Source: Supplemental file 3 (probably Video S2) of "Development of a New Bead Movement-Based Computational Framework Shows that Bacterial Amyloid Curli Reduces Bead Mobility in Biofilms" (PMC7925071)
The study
The authors add 1-µm fluorescent, negatively charged glyoxylate beads to biofilms of Enterococcus faecalis, Salmonella Typhimurium, Escherichia coli and curli (csgBA) mutants of the latter two. They image them by confocal microscopy and build software to analyse bead trajectories.

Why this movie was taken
It probably shows E. faecalis OG1RF, a non-motile species without curli-like protein, grown 24 h in an optical-bottom 96-well plate and imaged directly in PBS without flow. It serves as a comparison for biofilms on sealed, inverted coverslips. Green is SYTO 9, which stains bacterial DNA only, so dark areas may still contain matrix; red is the beads. One panel: a tilted 3D rendering in a box with axis ticks. Twenty frames, each a z stack (0.5-µm steps, about 18-20 µm deep) taking about 1 min; total about 18-20 min. Pixel size 0.48 µm. No clock is printed.

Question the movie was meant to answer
Do the beads and the biofilm change position over time when no coverslip is mounted on top, and if so how?

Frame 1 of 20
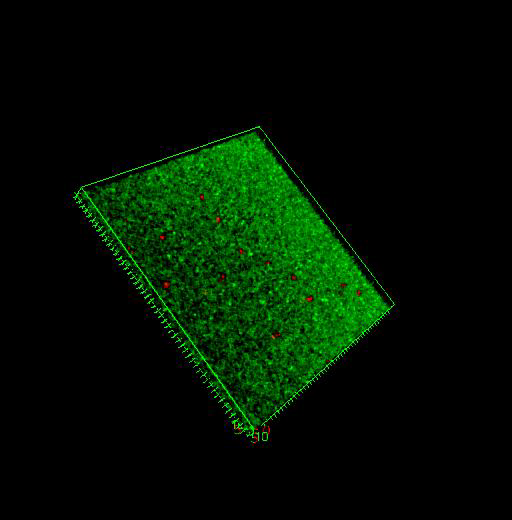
The biofilm is a near-confluent community, probably of *Enterococcus faecalis* after 24 h of growth on the well floor. These cocci, about 1 µm across and usually in pairs or short chains, have no flagella. In other work, *E. faecalis* biofilms are held together by Ebp pili, polysaccharides and extracellular DNA, forming a soft, viscoelastic gel. Cells in it can be displaced by growth, thermal agitation or deformation of the whole layer, but they cannot swim.

SYTO 9 reports a continuous, finely grained lawn with small dark gaps, which may be matrix or fluid rather than empty space. The signal is denser along one side, from more cells there or from uneven tilt or illumination.

About a dozen beads lie scattered as singles or close pairs, without large clumps. Being coccus-sized and negatively charged, they probably adhere little to the similarly charged cell walls and are held mainly by crowding. Several appear in dark pockets among the cells, but this projection cannot tell whether they are embedded or resting on top.

One time point says nothing about motion. The test is whether beads wander independently (loose confinement), move together with the cells (the biofilm deforming or drifting), or stay put, with no coverslip on top and no flow.

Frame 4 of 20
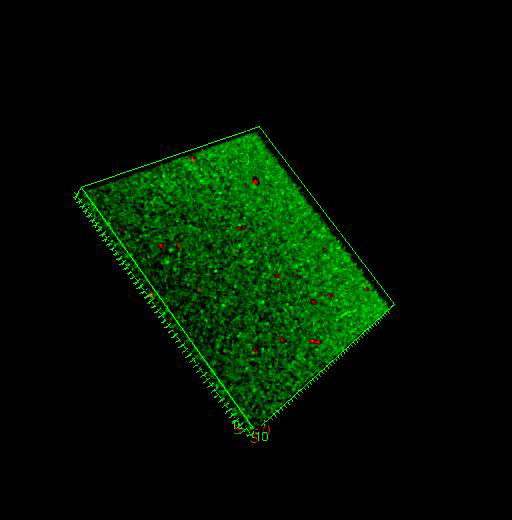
The biofilm is not holding its beads or its cells in fixed places. Within three minutes most beads have changed position, with no shared direction. The lawn keeps its broad density, but its fine SYTO 9 grain, which shows small groups of cells rather than single cocci, is largely replaced from one stack to the next. That would fit cells that are loosely linked and jostling, or partly suspended, more than a stiff gel, although noise adds to the change.

A free 1-µm bead in water would diffuse roughly 10 µm in a minute. Beads look about 5 µm wide here, so beads that shift by one or two of their own widths per frame are moving 5-10 µm, not far short of free diffusion. Others appear or vanish between stacks, by moving sideways or in depth or by being hidden by cells. The dark rim around a bead may only be the bead hiding the cells behind it.

One-minute sampling leaves many identities ambiguous. It also cannot separate thermal motion from fluid currents, or from stirring by swimming cells if the species assignment is wrong.

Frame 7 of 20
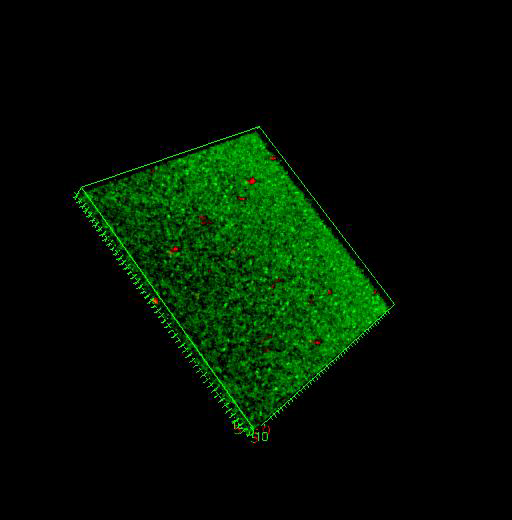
The biofilm lets most beads wander, but it holds at least one much more tightly. A bead in the dense lawn near the far corner stays within a few of its own widths throughout, as does the pair or doublet in the dense region near the opposite edge; elsewhere beads come and go between stacks. The wandering is not always independent: over the first of these three minutes most of the ten or so beads that can be retraced shift toward the sparse edge, by about 4 µm on average. A weak current or sideways yielding of a soft layer could do this, and it does not persist through the interval. Two lower beads seem to converge, then lie apart again, which, if they are the same two, argues against firm sticking.

The lawn's broad density is unchanged, so the layer has not collapsed. Its fine SYTO 9 grain keeps being replaced, so the cells themselves are probably rearranging, as in a weakly linked, fluid-like layer. A shift of the cells with the beads cannot be tested, because too little grain survives.

Several beads look stretched or split, probably because they move while the stack is collected; some close pairs may therefore be single moving beads.

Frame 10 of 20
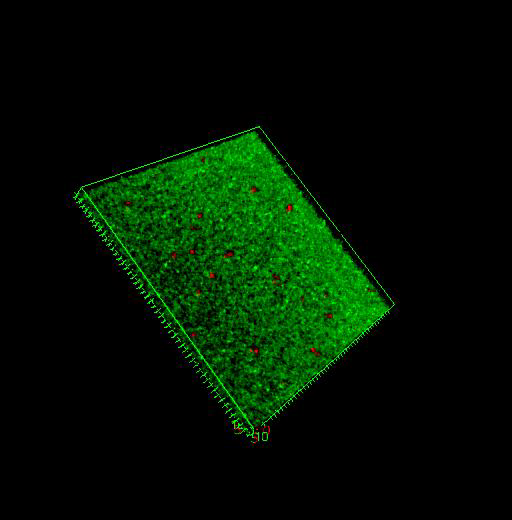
The biofilm still lets beads wander, and over these three minutes several follow short, traceable paths. On the sparser side, a group of beads absent or faint at frame 7 becomes visible, and most then shift by a width or two per stack, about 5-10 µm. That is somewhat less than, but comparable to, a free bead's step, so these need not be caged. They may be settling from the PBS onto or into the lawn, or coming into view from depth; the projection cannot tell which.

The bead near the far corner and one near the opposite edge creep the same way by roughly two widths, while the doublet between them barely moves. That suggests local yielding, a weak current or chance rather than drift of the whole layer.

The cell layer is meanwhile getting brighter: SYTO 9 rises by about 6-7% in three minutes, in both the dense and the sparse parts. More cells may be settling into the imaged depth, or the cells may be binding more dye; a slow focus shift is also possible. There is no sign of cell loss or collapse.

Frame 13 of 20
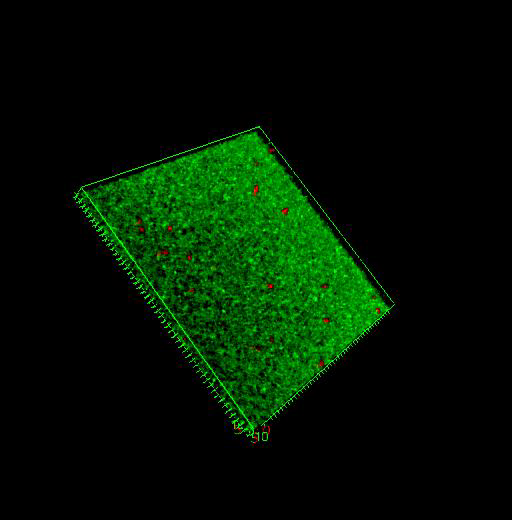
The biofilm holds a few beads closely while others roam. In the dense lawn, the bead near the far corner wanders out and back, and its neighbour at the margin shifts by about a width or less, 1-6 µm per minute. A free bead would move about 10 µm, so these two are probably slowed several-fold by crowded cells and matrix. They are selected examples: other beads that can be retraced in dense and sparse parts take similar steps, so density alone does not explain who is held.

On the sparser side, one bead travels about 25-30 µm one way over three stacks, in steps a free bead could make. At frame 11 four or five spots there form a loose line some tens of micrometres long, then scatter by the next stack. They may be separate beads passing, or moving beads caught more than once during the scan; no lasting clump forms.

The doublet near the opposite edge now appears single, as does a split bead mid-lawn, so many doublets are probably smeared single beads. SYTO 9 rises by a further 7%, and dark gaps become fewer, while the broad density gradient persists. More cells in view or more bound dye could explain this.

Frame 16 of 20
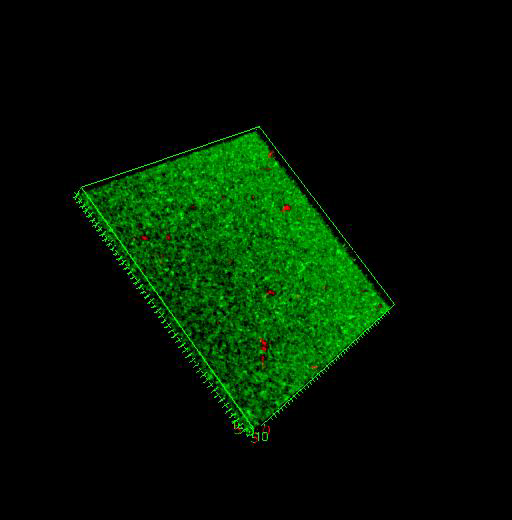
The biofilm keeps filling in as individual beads wander. SYTO 9 rises by another 7%, more strongly in the sparse part (about 13%) than in the dense part (about 3%), so the dark gaps shrink and the density gradient flattens while keeping its direction. That would fit cells settling or spreading into the gaps, though greater dye uptake or a focus change could contribute. Growth in PBS is unlikely to be this fast.

In the dense lawn, one bright bead stays within about a width throughout, as expected for tight caging. Two others fade almost where they were, and a third fades and is lost. They may be sinking among the cells, being covered by them, or leaving the imaged depth, so motion in depth matters as well as motion sideways.

Mid-lawn, two beads lie side by side, then apparently separate, and one lingers, which argues against strong adhesion if their identities are right. In the sparser part, two or three spots lie in a rough line from frame 14 and form a broken column at frame 16. The column is longer than the whole imaged depth would appear, so it is probably a loose group of beads or beads moving during the scan. It is not evidence of aggregation.

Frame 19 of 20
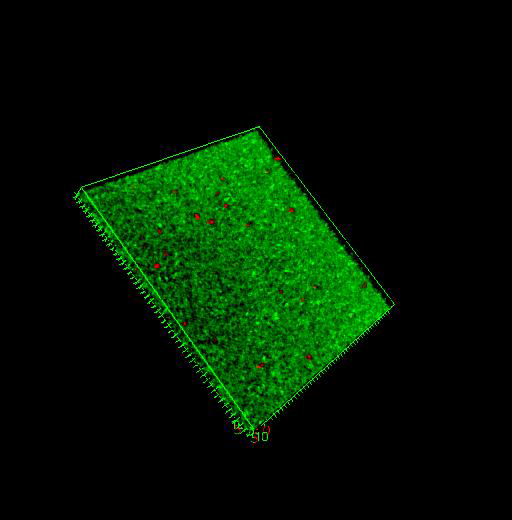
The biofilm is still letting beads move singly, and it has not gathered them into clumps. The vertical column in the sparser part breaks up over three stacks, first into separate spots and finally into one smeared bead with perhaps a faint neighbour. Any contact there was therefore loose, whether it was several neighbouring beads or moving beads caught more than once during the scan.

Mid-lawn, two beads about three widths apart keep a similar spacing over the last minute; one interval cannot show whether they are linked, share surroundings or match by chance. The bright bead in the dense lawn stays within about a width but dims, probably through a change in depth or partial covering by cells. Having wandered so little for about ten minutes, it is the clearest case of a bead that is held, since free diffusion would have carried it tens of micrometres.

More beads become visible on the sparser side, some only in the last stack, so exchange in depth or arrival from the PBS remains likely. The layer keeps brightening with SYTO 9, by about 5% over this interval. Its broad gradient keeps its direction, so there is no collapse or cell loss.

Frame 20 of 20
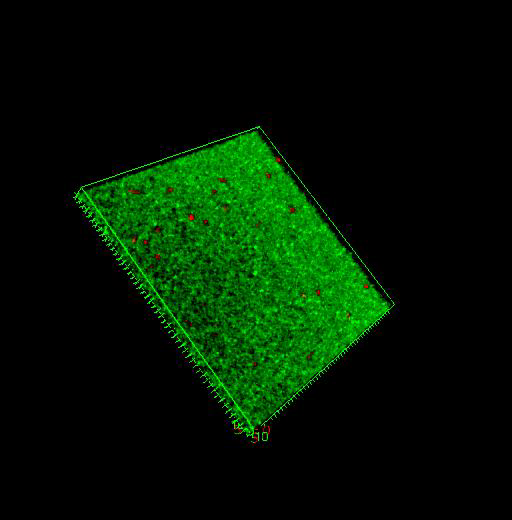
The biofilm ends with its broad density pattern in place, but with both its cells and most of its beads rearranged. In the last minute the two mid-lawn beads each shift about one width, 5-6 µm, toward the sparse edge and keep their spacing. A few others on that side step roughly the same way, but taken together the beads' directions are no more aligned than expected by chance. A patch of soft matrix yielding, or a weak local current, is possible but not shown. The bead held near the dense margin barely moves. Elsewhere one bead is lost while others appear or brighten, so exchange in depth continues.

SYTO 9 is now about 35% brighter than at the start, and the dark gaps have nearly closed. The gain is larger in the sparse part, so the gradient has flattened. Bleaching would do the opposite, so cells settling into view, more bound dye or a focus shift must outweigh it.

Over about 19 minutes, then, beads move without a coverslip on top, mostly singly and without lasting clumps, some nearly as far as free beads and a few closely held. That fits a loosely linked, fluid-like layer, though cell identity and the force driving the beads remain unproven.

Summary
The biofilm, probably *E. faecalis*, is a lawn of cells that keeps its broad density pattern while its fine structure and most of its beads keep moving. At the start, SYTO 9 reports near-continuous cells, with about a dozen clear beads among them. By about 3 min most beads had changed position without a shared direction, and the fine SYTO 9 grain was largely replaced between successive stacks, so the cells are probably only loosely linked. Around 3-4 min most retraced beads shifted about 4 µm toward the sparse edge, a brief common step. From about 6 min SYTO 9 brightened steadily, ending about 35% higher, with more gain in the sparse part. Two beads in the dense lawn each stayed within roughly 15 µm for about 11 min, where free beads would have spread about 30 µm. Most others took steps near 5 µm per minute or were lost. Near 15 min several faded in place, and a broken column of spots formed and dispersed by 18 min, so it was not a lasting clump. Crowding and matrix probably slow beads several-fold or less, with thermal motion or weak currents driving them.

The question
Partly answered. Beads do change position with no coverslip on top: their arrangement differs between frames 1, 7, 13 and 20, and frames 10 to 13 give many traceable steps. Motion is mostly individual and uneven, with apparent exchange in depth; retraced steps are similar in dense and sparse parts. The biofilm does not collapse, and its density gradient persists but flattens. Its cells also rearrange: little fine grain survives a minute, whereas in two other, patchier movies of the study the grain stays almost unchanged between stacks. For that reason small drifts of the whole layer cannot be ruled out from the cells. One-minute stacks cannot follow every bead or separate diffusion from currents. The movie alone cannot show what a coverslip changes, and its match to this condition is itself uncertain.

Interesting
1. SYTO 9 rises by about 35% in 19 min, about 57% in the sparse part and 21% in the dense part, while three other movies of the study fade. Cells may be settling into view or binding more dye; growth in PBS seems unlikely. The rise itself is clear, its cause unknown, and focus drift could contribute. Constitutive GFP cells, with fixed cells as a control, would help.

2. The cell grain is nearly all replaced within a few minutes. The layer may be a loose sediment of cells rather than a cross-linked gel, or stirred by currents or by swimming cells if the species is another. Confidence is moderate, since noise adds to the change. Faster imaging of single cells would test it, as would DNase or pilus mutants if this is *E. faecalis*.

3. Beads sometimes step together: most retraced beads between frames 4 and 5, and two mid-lawn neighbours between frames 19 and 20. A soft patch or a current may have carried them. Confidence is low, especially for the second, where overall directions are no more aligned than chance. Faster imaging could test whether correlation falls with distance.

